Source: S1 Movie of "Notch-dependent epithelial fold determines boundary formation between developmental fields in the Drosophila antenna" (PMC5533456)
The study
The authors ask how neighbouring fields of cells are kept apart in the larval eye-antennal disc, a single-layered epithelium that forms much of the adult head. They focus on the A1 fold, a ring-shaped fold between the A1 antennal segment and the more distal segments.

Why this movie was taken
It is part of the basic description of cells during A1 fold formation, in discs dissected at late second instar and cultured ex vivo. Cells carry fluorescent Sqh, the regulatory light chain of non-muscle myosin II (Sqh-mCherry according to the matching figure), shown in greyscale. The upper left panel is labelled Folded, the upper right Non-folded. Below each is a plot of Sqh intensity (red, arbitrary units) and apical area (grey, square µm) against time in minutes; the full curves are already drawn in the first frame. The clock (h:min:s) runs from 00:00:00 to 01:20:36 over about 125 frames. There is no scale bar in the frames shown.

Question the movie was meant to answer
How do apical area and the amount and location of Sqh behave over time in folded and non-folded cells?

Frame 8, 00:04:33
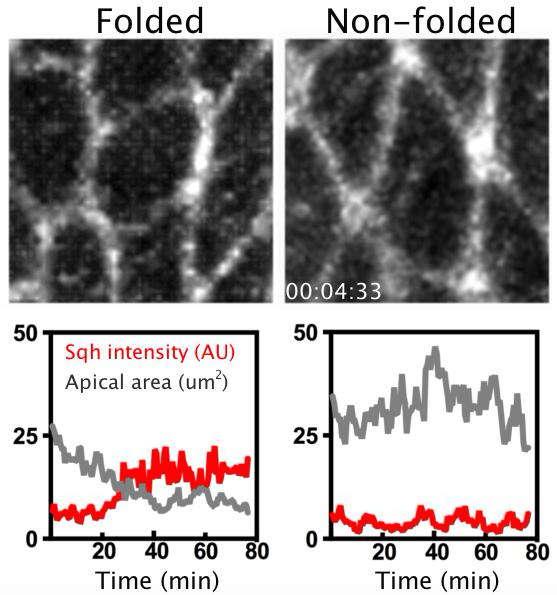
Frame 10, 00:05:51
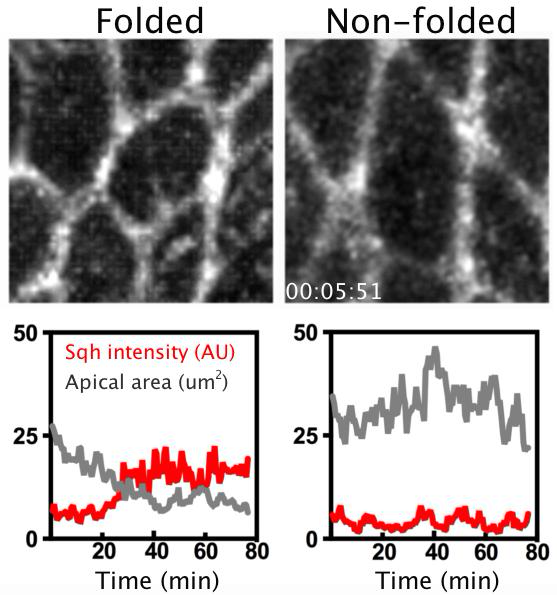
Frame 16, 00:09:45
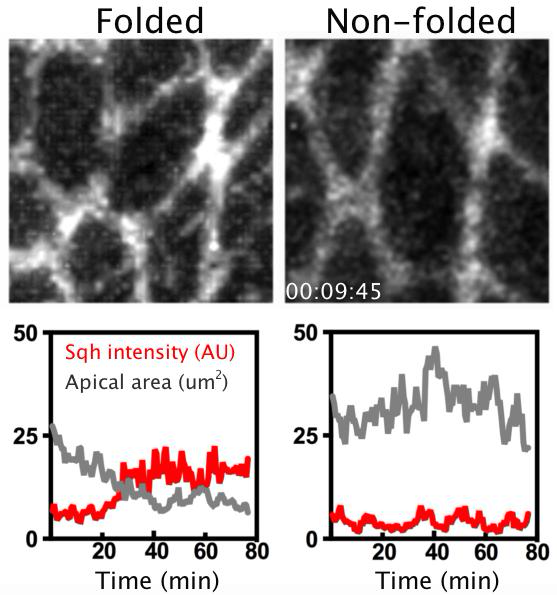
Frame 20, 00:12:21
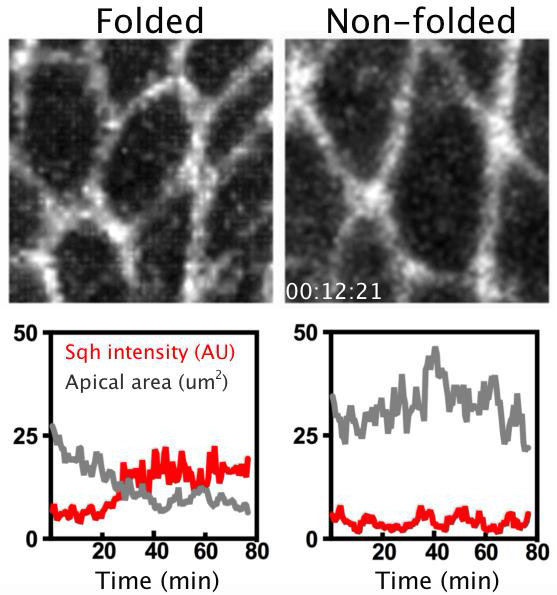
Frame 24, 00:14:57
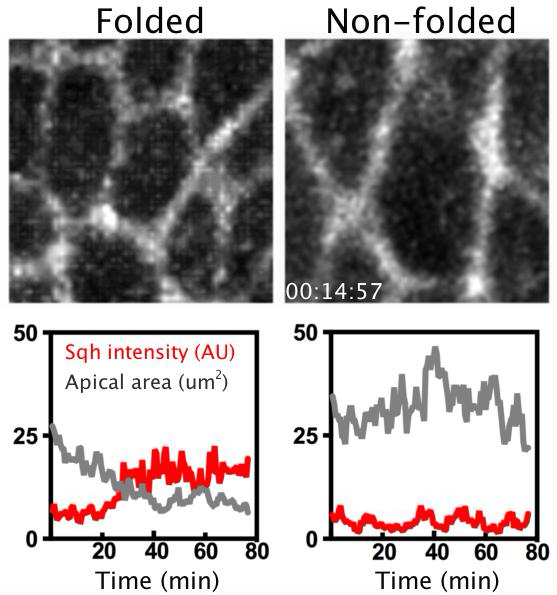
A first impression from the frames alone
The apex loses about a third of its area before Sqh density rises, so its total apical Sqh may fall early. Frames and curve: plotted area goes from about 27 to about 16-20 square µm in the first 15-20 minutes while Sqh stays at about 4-8. If intensity is a mean per area, density times area drops in the first 10 minutes rather than staying flat (inference from approximate curve readings). A simple model in which myosin accumulates and then constricts does not predict this order. Inference: existing myosin may be activated without recruitment, neighbours may compress the cell, or cell-height or basolateral forces may start the shrinkage.

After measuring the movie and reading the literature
Cell surface shrinks before myosin brightens, one cell
In the one folding fly antennal-disc cell that was followed, the top surface shrank by roughly a fifth to a quarter before its myosin brightened at about 20 minutes, but part of that shrinkage reversed, and the non-folding control's plotted curves also dip early.

When the A1 fold of the fly antennal disc forms, its cells narrow at their apical surface, and myosin is thought to pull them closed. The first reader noticed that the tracked cell narrows before its myosin density rises.

The order is there in 1 of 1 folded cell. The plotted area falls from 25 to about 17.5 µm² by 12-18 minutes while Sqh stays flat until 20 minutes. My own segmentation of every frame gives 16.2 to 11.6 µm² by 15-18 minutes, with a fitted Sqh rise at 20 minutes, stable to segmentation settings. The plotted Sqh behaves like a mean density, so total does fall, by 19%.

The evidence against comes from four places. First, most net loss is in the first six minutes; from minute 4 to 20 there is no significant trend, and the cell re-expands to 13.3 µm². The lasting reduction to about 8 µm² coincides with the Sqh rise. Second, the non-folded cell's plotted area also dips early, and its density times area halves by 8-12 minutes without any fold. A 28% fall over 15 minutes remains rare there (2% of windows), but a falling total is not special to folding. Third, the Sqh rise is shared: the panel median and the left neighbour brighten about 1.5-fold against 1.8-fold in the tracked cell. That may be fold-wide recruitment or a change of focus, so its onset poorly dates this cell's recruitment. Fourth, plotted areas exceed those implied by the Fig 3F scale bar, most at the start.

No cause was tested. Total Sqh is only density times area and cannot separate activation of existing myosin, squeezing by neighbours or forces lower in the cell. The authors mark medial Sqh at 13 minutes, so a mean can hide early pulses. My preferred reading, inferred, is fluctuation and weakly held early shrinkage followed by stabilised constriction, as known for ventral-furrow pulses; in C. elegans the reported order is the reverse, contraction first.

The paper draws the curves but states only periodic accumulation as area decreases; its many-cell data show area without Sqh, and the two other movies cannot resolve single apices. This is a weak lead from one cell. The deciding test is Sqh with a membrane marker in many A1 cells, aligned to each cell's onset of shrinkage, with Rok inhibited before the rise.

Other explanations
1) Passive squeezing or cell-shape change (about 20%). For: first loss is mainly along the long axis, 6.27 to 5.28 µm by 6-9 min, width 3.42 to 3.19. Against: long axis returns to 6.04 at 9-12 min; no force measured.
2) Focus, tilt or projection (about 20%). For: stacks were rotated, cropped and projected; the Sqh rise is panel-wide (median x1.56, darkest 1% x1.76, starts 17.6-18.2 min) and in the left neighbour (medial x1.5, start 19.5) against x1.81 in the tracked cell; medial ratio tracked/left goes only from about 1.06-1.25 before 30 min to 1.39 at 30-40. Against: left neighbour is about 15 µm² at 21-27 min and 13 at 30-50 (small fall, earlier contours unusable, so no control for the first 15 min); non-folded panel does not brighten, though a shared stack is not stated.
3) Basolateral or height forces first (about 5%). For: folded cells end with basolateral height 10.1 against 17.3 µm. Against: fixed endpoints give no order.
4) Segmentation noise: unlikely. A single chance fluctuation is not excluded: n=1 and the history before frame 1 is unknown.

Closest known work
Nearest, PMC4445457 (passages read): many ventral-furrow pulses; weak or unratcheted early, ratcheted with persistent myosin later. Same: reversible area change before stable constriction. Differs: embryo, many cells, myosin pulses tied to constriction. Left as new: only that, in one A1 fold cell, area loss came before a rise in mean Sqh.
PMC10081768 (passages read): in C. elegans gastrulation, and by its citation early ventral furrow, contraction precedes apical shrinkage; coupling, not myosin activation, is the proposed trigger. Same: shrinkage onset need not coincide with recruitment. Differs: reverse order, myosin contraction first.
PMC6218478 (passages read): wing-disc folds form by basal or lateral tension at nearly constant apical area. Differs: no apical shrinkage.
PMC7054018 (passages searched): nothing on this order. PMC5338918, PMC4064686, PMC12005724: seen as search entries only.
Ten searches showed no report of this order in the A1 fold.

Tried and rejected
First report said the non-folded cell shows no early loss; digitising its curve shows it dips, so this was withdrawn. Unconstrained watershed split the cell, replaced by seeded tracking. First crops missed the top of the panel and counted white border as saturation; corrected saturation 0-3%. No repeated frames: every interval differs. Area-Sqh cross-correlation: whole-cell mean r=-0.53 at zero lag, medial -0.25, so partly a boundary effect. Left-neighbour areas before about frame 26 and non-folded frames 57-63 were unusable.

